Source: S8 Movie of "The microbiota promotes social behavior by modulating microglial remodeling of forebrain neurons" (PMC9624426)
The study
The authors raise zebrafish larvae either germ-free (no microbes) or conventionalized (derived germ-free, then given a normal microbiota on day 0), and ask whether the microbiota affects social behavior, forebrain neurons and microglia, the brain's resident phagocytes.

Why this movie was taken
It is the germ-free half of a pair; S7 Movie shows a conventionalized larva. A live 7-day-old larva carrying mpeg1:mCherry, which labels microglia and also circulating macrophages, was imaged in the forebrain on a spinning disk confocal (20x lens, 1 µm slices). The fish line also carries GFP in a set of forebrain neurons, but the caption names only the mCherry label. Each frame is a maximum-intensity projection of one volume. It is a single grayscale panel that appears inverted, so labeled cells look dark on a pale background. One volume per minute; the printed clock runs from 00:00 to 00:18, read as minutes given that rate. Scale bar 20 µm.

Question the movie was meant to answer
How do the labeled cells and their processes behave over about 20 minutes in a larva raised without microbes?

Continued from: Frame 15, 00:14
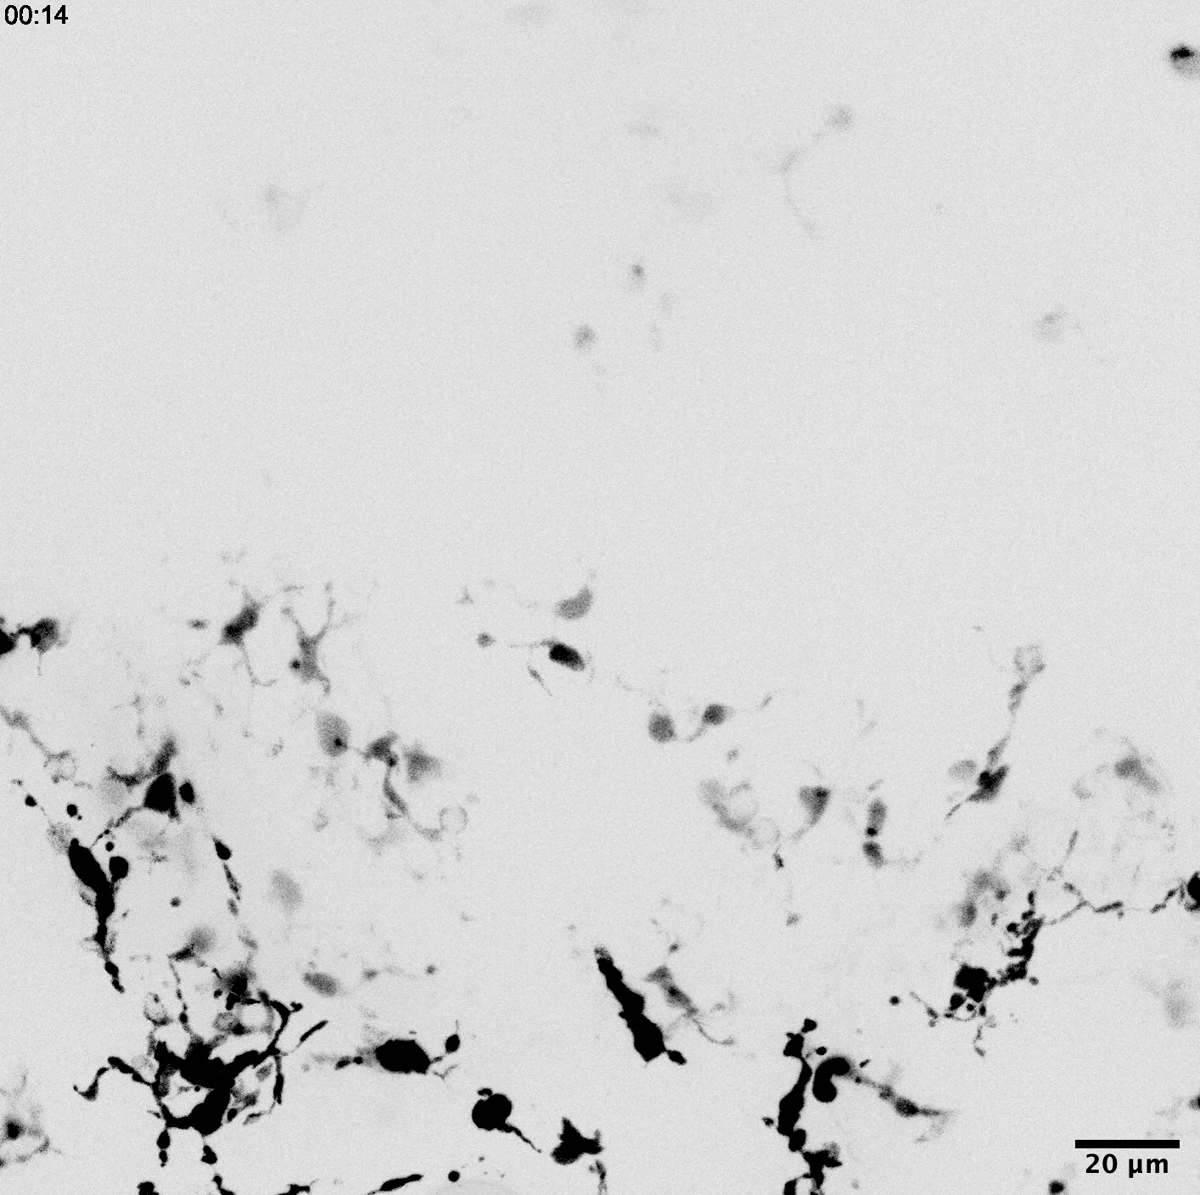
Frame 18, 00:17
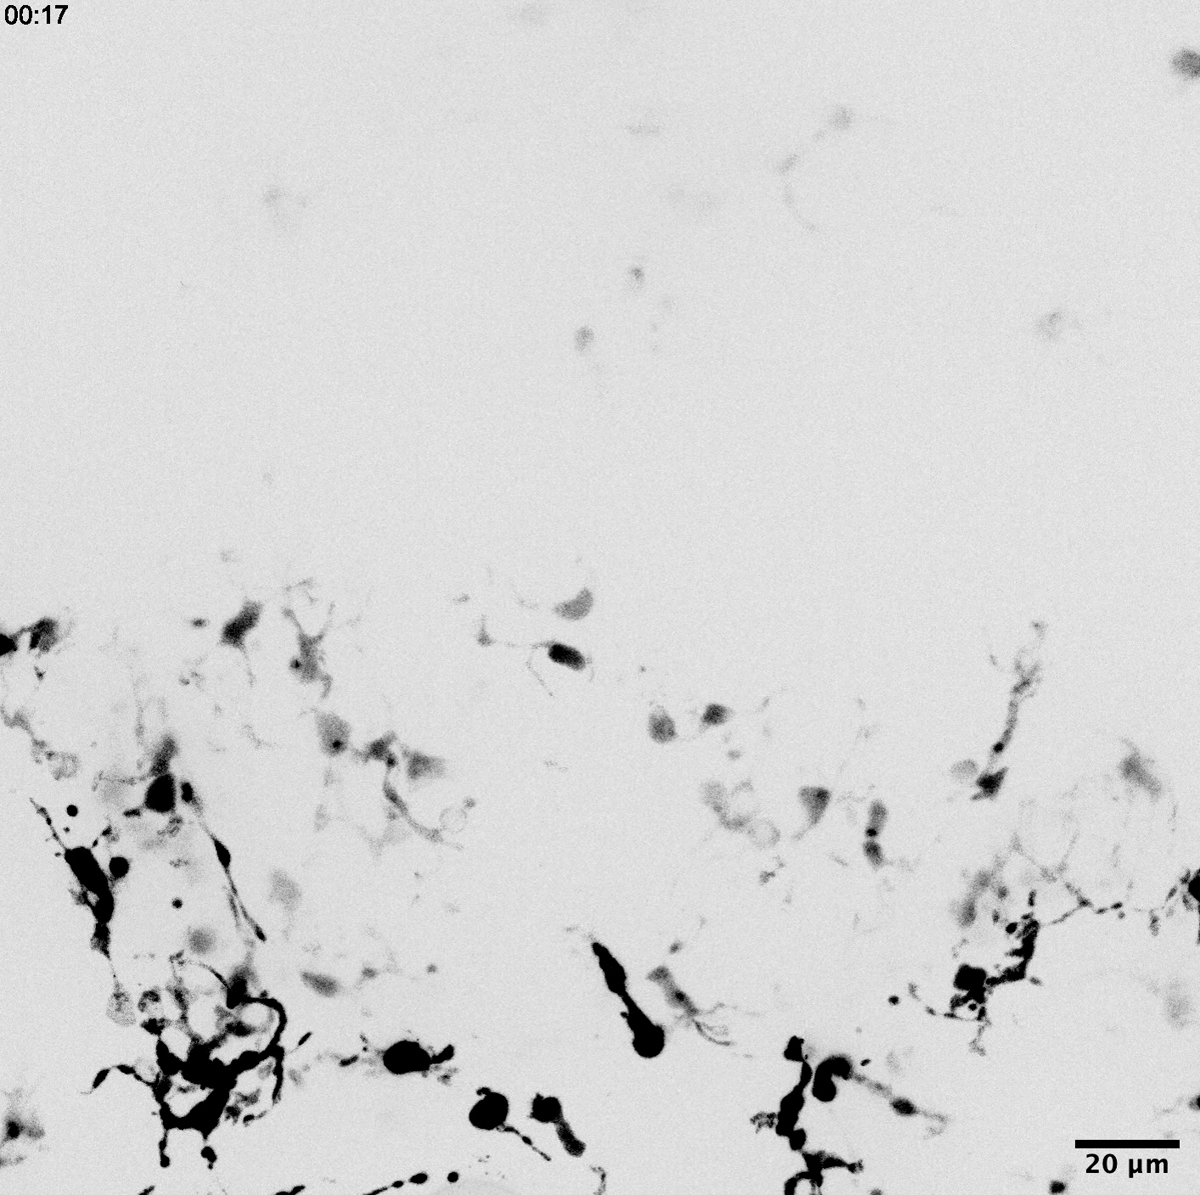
The mobile cell turns back, showing that it can reverse as well as cross. It becomes two-lobed, and its centre shifts about 6 µm toward the compact cell, with the front lobe leading, yet a gap remains. A microglia with most of its label in arms would not usually shift its body like this, so a macrophage or amoeboid microglia remains likelier.

Around the middle of the band, the spindle-shaped cell loses its small rear extension and rounds its rear. Its filled arm narrows at the base but keeps about the same strongly labeled area, with more label toward the tip. The cytoplasm is therefore splitting into front and rear masses rather than draining back, probably by contraction between them.

The cell with the thickened arm ruffles at one end by fifteen minutes, then shows a fine, straight process there. Its opposite arm thins to a thread with a lacy, pale-centred ending close to the large ramified cell; contact or engulfment cannot be established. Nearby, a fine process with a swelling straightens and gains a defined tip.

One fainter cell thickens its process, and a dense bead emerges near its base and moves outward, so the cell is probably moving contents along it. The terminal ring on this process breaks into fine extensions, while the two rings about 5 µm across persist. Most fainter bodies stay put.

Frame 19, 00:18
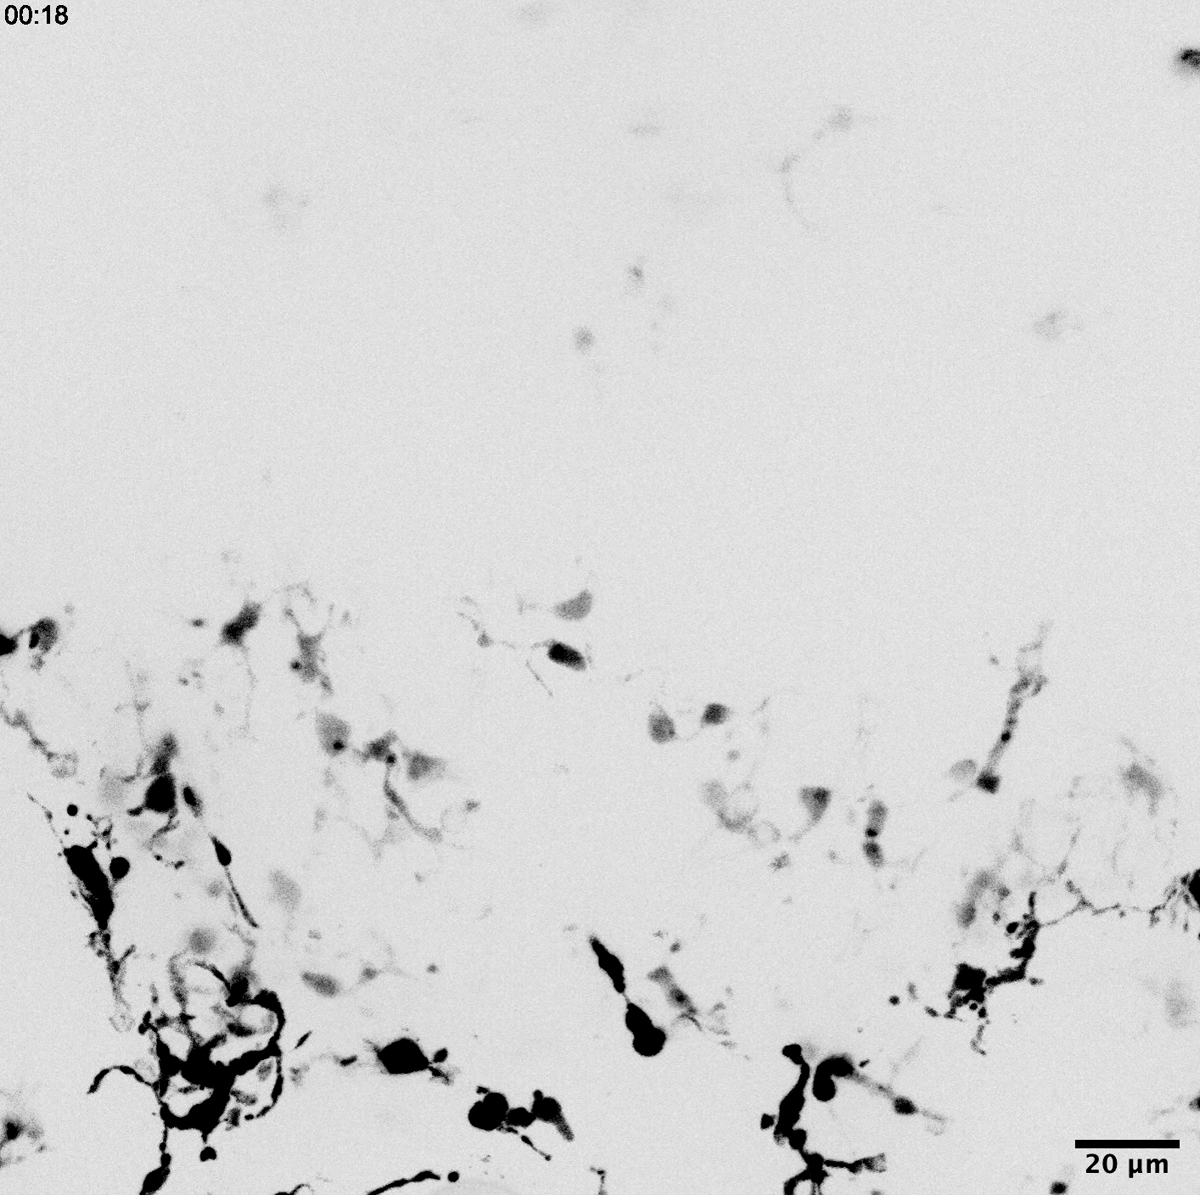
In this last minute the mobile cell extends a lobe across the gap to the compact cell. The joined area equals the two cells' separate areas, and the mobile cell's trailing lobe shrinks, so the lobe probably belongs to the mobile cell as it moves forward. Contact or overlap in depth would look the same.

Remodelling shows no sign of running down without microbes. The thread with the lacy ending thickens into a beaded, side-branched arm while that ending shrinks, again as if a thin protrusion is filled from behind. The spindle-shaped cell pinches to a very thin neck between its arm and rounded rear, probably by local actomyosin contraction; both parts remain joined.

The large ramified cell loses the ring-like structures beside its branches, while one beaded branch suddenly runs into a large swelling several micrometres beyond its earlier tip, grown by that cell or reached from a cell beyond the field. Among fainter cells, the dense bead moves another 2 µm or so outward. The ring present since the start weakens but can still be made out, and the newer one remains clear. They could be slow cups, vacuoles or processes looped round an unlabeled body.

Across 18 minutes most bodies stay put, one cell migrates, and no engulfment is established. Whether microbes alter this behaviour needs the conventionalized comparison.

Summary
In this germ-free larva, mpeg1:mCherry-labeled cells rebuild their arms within minutes while most bodies stay put. Many are probably microglia, but macrophages cannot be excluded, and some faint cells could be GFP neurons. One strongly labeled cell probably migrates: it passes the elongated cell by 00:02, crosses the compact cell at 00:03 to 00:05, emerges beyond it by 00:08, separates at 00:09, then turns back from 00:14 and sends a lobe to the compact cell at 00:18. It covers about 42 µm in the first eight minutes, roughly 5 µm/min. The large ramified cell keeps its body in place while its branch endings change, as expected of surveying microglia. The elongated cell's arm tip passes from a ring to a hook to a knob, then the arm is largely lost by 00:14. The spindle-shaped cell grows a thin, lacy arm by 00:05, moves cytoplasm into it by 00:11, fills it by 00:14, then pinches to a narrow neck by 00:18. The smooth cell withdraws its thick arm by 00:08 and shrinks to a hooked body at 00:11. Actin-driven protrusion and actomyosin contraction probably power these changes. No engulfment is established.

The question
Without microbes, labeled cells continually extend, fill, thin and retract processes, with most bodies fixed and one apparently migrating cell. Fixed bodies with mobile processes match microglia in other wild-type zebrafish larvae (PMC6855094). The movie describes behaviour in this larva clearly, but answers the question only partly for microglia, because the label does not separate them from macrophages. Projection also leaves contacts uncertain, and one larva over 18 minutes gives no measure of variation. The conventionalized movie likewise shows processes remodelling from minute to minute, mostly fixed bodies and at least one mobile, strongly labeled body. It samples a different mix of cells, so this pair cannot show whether microbes change motility; several larvae analysed in the same way are needed.

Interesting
1. One smooth cell crosses two neighbours and later reverses (00:00 to 00:18). Conserved area and the separation at 00:09 make a separate cell likely; its identity is a guess. Microglia that lose dynamic microtubules also turn amoeboid and mobile (PMC9674339). Add microglial and vessel markers and track it in three dimensions.

2. A ring about 5 µm across at the end of one faint process lasts from 00:00 to 00:18, weakening at the end, and another closes nearby by 00:14 and stays. Many strongly labeled tips lose rings within minutes. These could be slow or stalled cups, vacuoles or loops round an unlabeled body; I have low confidence in any one. Label dying cells and acidic phagosomes, and image full volumes faster.

3. Thin arms sometimes precede bulk cytoplasm (spindle-shaped cell, 00:05 to 00:18), and the filled arm then narrows at its base without draining back. Exploratory protrusions may be tested before a cell commits volume to them; the mechanism is a guess. Image membrane, F-actin and myosin reporters together, then acutely inhibit Rho kinase.

